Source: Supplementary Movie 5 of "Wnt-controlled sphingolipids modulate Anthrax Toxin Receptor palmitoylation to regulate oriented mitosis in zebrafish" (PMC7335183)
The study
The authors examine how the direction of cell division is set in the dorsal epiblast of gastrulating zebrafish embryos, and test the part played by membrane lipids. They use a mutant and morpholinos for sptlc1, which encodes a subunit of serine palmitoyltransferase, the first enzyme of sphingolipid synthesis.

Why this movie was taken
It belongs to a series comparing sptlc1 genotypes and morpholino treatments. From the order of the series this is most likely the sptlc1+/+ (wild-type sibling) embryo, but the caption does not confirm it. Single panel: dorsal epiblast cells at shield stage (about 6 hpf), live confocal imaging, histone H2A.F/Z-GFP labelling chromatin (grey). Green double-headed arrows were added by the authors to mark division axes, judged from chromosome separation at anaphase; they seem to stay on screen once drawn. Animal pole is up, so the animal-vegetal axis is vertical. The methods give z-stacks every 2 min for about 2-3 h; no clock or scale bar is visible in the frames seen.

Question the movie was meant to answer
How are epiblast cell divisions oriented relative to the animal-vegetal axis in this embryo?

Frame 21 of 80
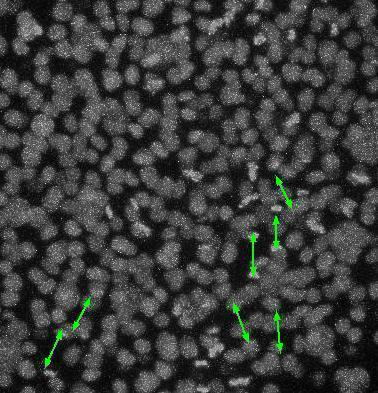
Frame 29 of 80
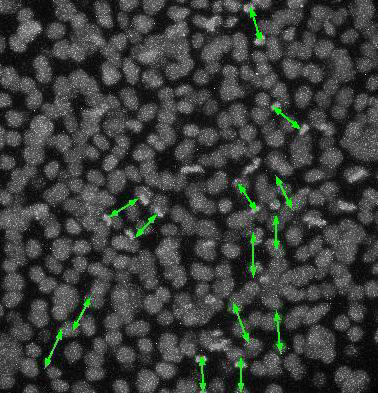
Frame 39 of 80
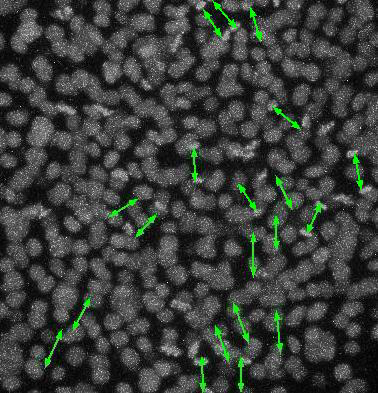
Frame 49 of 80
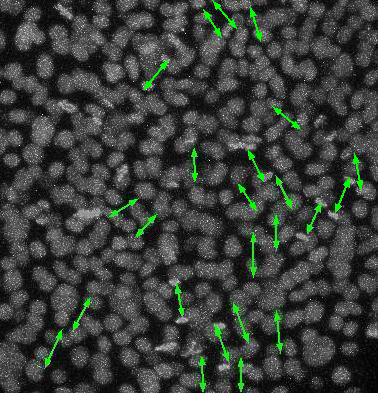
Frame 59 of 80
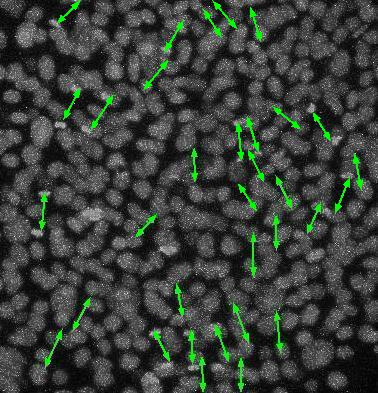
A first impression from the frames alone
Mitoses occur in adjacent pairs that divide within a few frames of each other and share nearly the same axis, including when that axis is off animal-vegetal. Seen: at least six times, two close neighbours are marked within about 0-5 frames, and their arrows are close to parallel or lean the same way. Just right of centre, two chromatin masses form plates lying almost end to end (about frames 43-50) and then divide side by side by frame 57. The most oblique division also has an adjacent partner leaning the same way, so the misaligned cells are not simply isolated failures. Known: sister cells often keep similar cycle timing after the early synchronous cleavages. Inference: the pairs may be sisters, or neighbours sharing a local orienting cue such as polarity, stretch or crowding. If so, the divisions are not independent samples, and the effective number behind the axial bias is smaller than 40. The notes treat each division separately.

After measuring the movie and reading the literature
Touching cells sometimes divide together in one embryo
In one fish embryo a few touching cells divide almost together and along similar lines, slightly more often than chance predicts, but this did not repeat in four other embryos, and the shared direction is mostly a regional pattern.

The dorsal epiblast of the zebrafish gastrula divides mainly along the animal-vegetal axis. The first reader saw adjacent divisions close in time and nearly parallel, and proposed sisters or a local cue. Neither cause can be tested here: the parents divided before filming and there is no membrane label.

All six pairs are there among 40 marked divisions, 15-38 px apart, 0-6 frames apart and within 2-24 degrees. In the four viewed closely the chromatin agrees. Two vegetal neighbours hold plates side by side and separate together at frames 53-54; pairs right of centre and at the animal edge lie end to end and separate within a few frames; the most oblique division and its partner separate about six frames apart.

Is that more than chance? In the reader's own window it is not: 5 synchronous, parallel pairs closer than 50 px against 3.5 after shuffling times (p=0.26). At contact spacing it is: 4 of 11 pairs closer than 30 px are synchronous against 1.5 expected, and correcting across 35 cut-offs leaves p=0.028 in this movie. None of four other embryos repeats it (pooled corrected p=0.29). Planted pairs show the test finds nine 94% of the time but three only 19%, so a few coupled pairs per embryo remain possible.

Parallelism is firmer but not tied to synchrony. Over five embryos, 119 near pairs differ by 25.5 degrees against 34.1; a linear regional axis leaves p=0.004, a quadratic one p=0.07. Neighbours 6-15 frames apart are as parallel as synchronous ones. Against a fixed regional pattern, pairs more than 30 frames apart are less alike in Movies 5 and 10, not in 6, 7 or 9. Neighbours also resemble each other in the randomised Movies 7 and 9, so local alignment is not simply the animal-vegetal bias.

The caution about independence is therefore partly right: the paper's chi-square tests count divisions. In Movie 5 the crude correction, 40 to about 30, is not significant and leaves the bias intact.

Figures 2, 4 and 7 and Supplementary Fig. 6 show no timing or neighbour analysis, and the text has none. The nearest paper opened shows bridged epiblast sisters, not synchrony.

One separate result: Movies 5 and 8 are the same recording with different crops and arrows. Their angles repeat within about 3 degrees, their times only within about 4 frames.

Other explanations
1. A few touching cells, perhaps sisters, really are coupled in timing (about 20%). For: three close pairs synchronous in the chromatin; corrected p=0.028 in Movie 5. Against: 0 of 4 other embryos; pooled <20 px, dt<=2, 2 of 11 pairs vs 0.7 expected, p=0.15, and dt<=5, 2 vs 1.4. Sisterhood untested.
2. Local cue beyond the regional pattern, independent of timing (about 25%, overlapping the main explanation). For: pooled neighbour alignment p=0.004 after a linear field; it also appears in the randomised embryos (Movie 7 neighbours 37.4 vs 46.2 deg, p=0.031; Movie 9 34.7 vs 46.8 at <65 px, p=0.016), where a common A-V bias is absent. Against: p=0.07 after a quadratic field; Movie 10 shows none (20.0 vs 21.5).
3. Annotation artefact (about 10% as main cause). Four arrows appear together at f56 and arrows lag anaphase; the authors' two annotations of this recording differ by a median 4 frames, maximum 15. Against: the four pairs viewed closely are near-synchronous in the chromatin (within 6 frames). Only author-chosen divisions were counted, so unmarked mitoses remain a bias.
4. Statistical non-independence: partly supported. Crude effective n for the A-V component is about 30 of 40 in Movie 5, but that correlation is not significant (0.16, p=0.10). It is significant in Movies 7 (0.33, p=0.023) and 9 (0.79, p=0.006). Signed lean is correlated in Movies 5 (0.46, p=0.002) and 6 (0.57, p=0.006). The A-V bias in Movie 5 itself stands (axial R 0.63; 70% within 30 deg).

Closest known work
Nearest opened: PMC3102083 (passages), same tissue. Zebrafish epiblast sisters, mostly from pre-gastrula divisions, can stay joined by long bridges (average 215 um; about one cell in five) and divide normally; bridged pairs show no obvious alignment with the body axis. It gives no synchrony or shared-axis test in the passages read. Left as new: a count of near-synchronous touching divisions in one embryo, and neighbour alignment of division axes over five embryos, partly regional.
PMC5431842 (opened, passages): mouse skin divisions align with the long axis of neighbouring interphase cells via Celsr1/Fz6. Same idea of local alignment; different tissue, neighbours not co-dividing.
PMC7335183 (source, opened): A-V bias only.
PMC6381790, PMC4197447 (search abstracts only, not opened): shape/stress orient divisions in Xenopus; regional change of division axis in zebrafish lens.
Six searches on the topic found no report of paired synchronous epiblast divisions; classic non-open papers were not reachable.

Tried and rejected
Movie 8 as replicate: rejected, same recording. "Only an annotation effect": rejected for the four pairs viewed closely, by chromatin. My first reading, "chance only", was narrowed after the corrected test over cut-offs gave p=0.028 in Movie 5. Earlier-of-two annotation times: 8 vs 5.9, p=0.23. Movie 7 timing excess at one cut-off (<50 px: 8 vs 3.3, p=0.012) is not parallel (mean 42 deg) and its nearest-neighbour gap runs the other way (37 vs 25 frames, p=0.98). Backward tracking for sisters not possible: parents divided before frame 1. Automatic arrows for Movies 8 and 10 fragmented and were redone, with Movie 10 endpoints read by hand; one merged Movie 7 arrow was split.

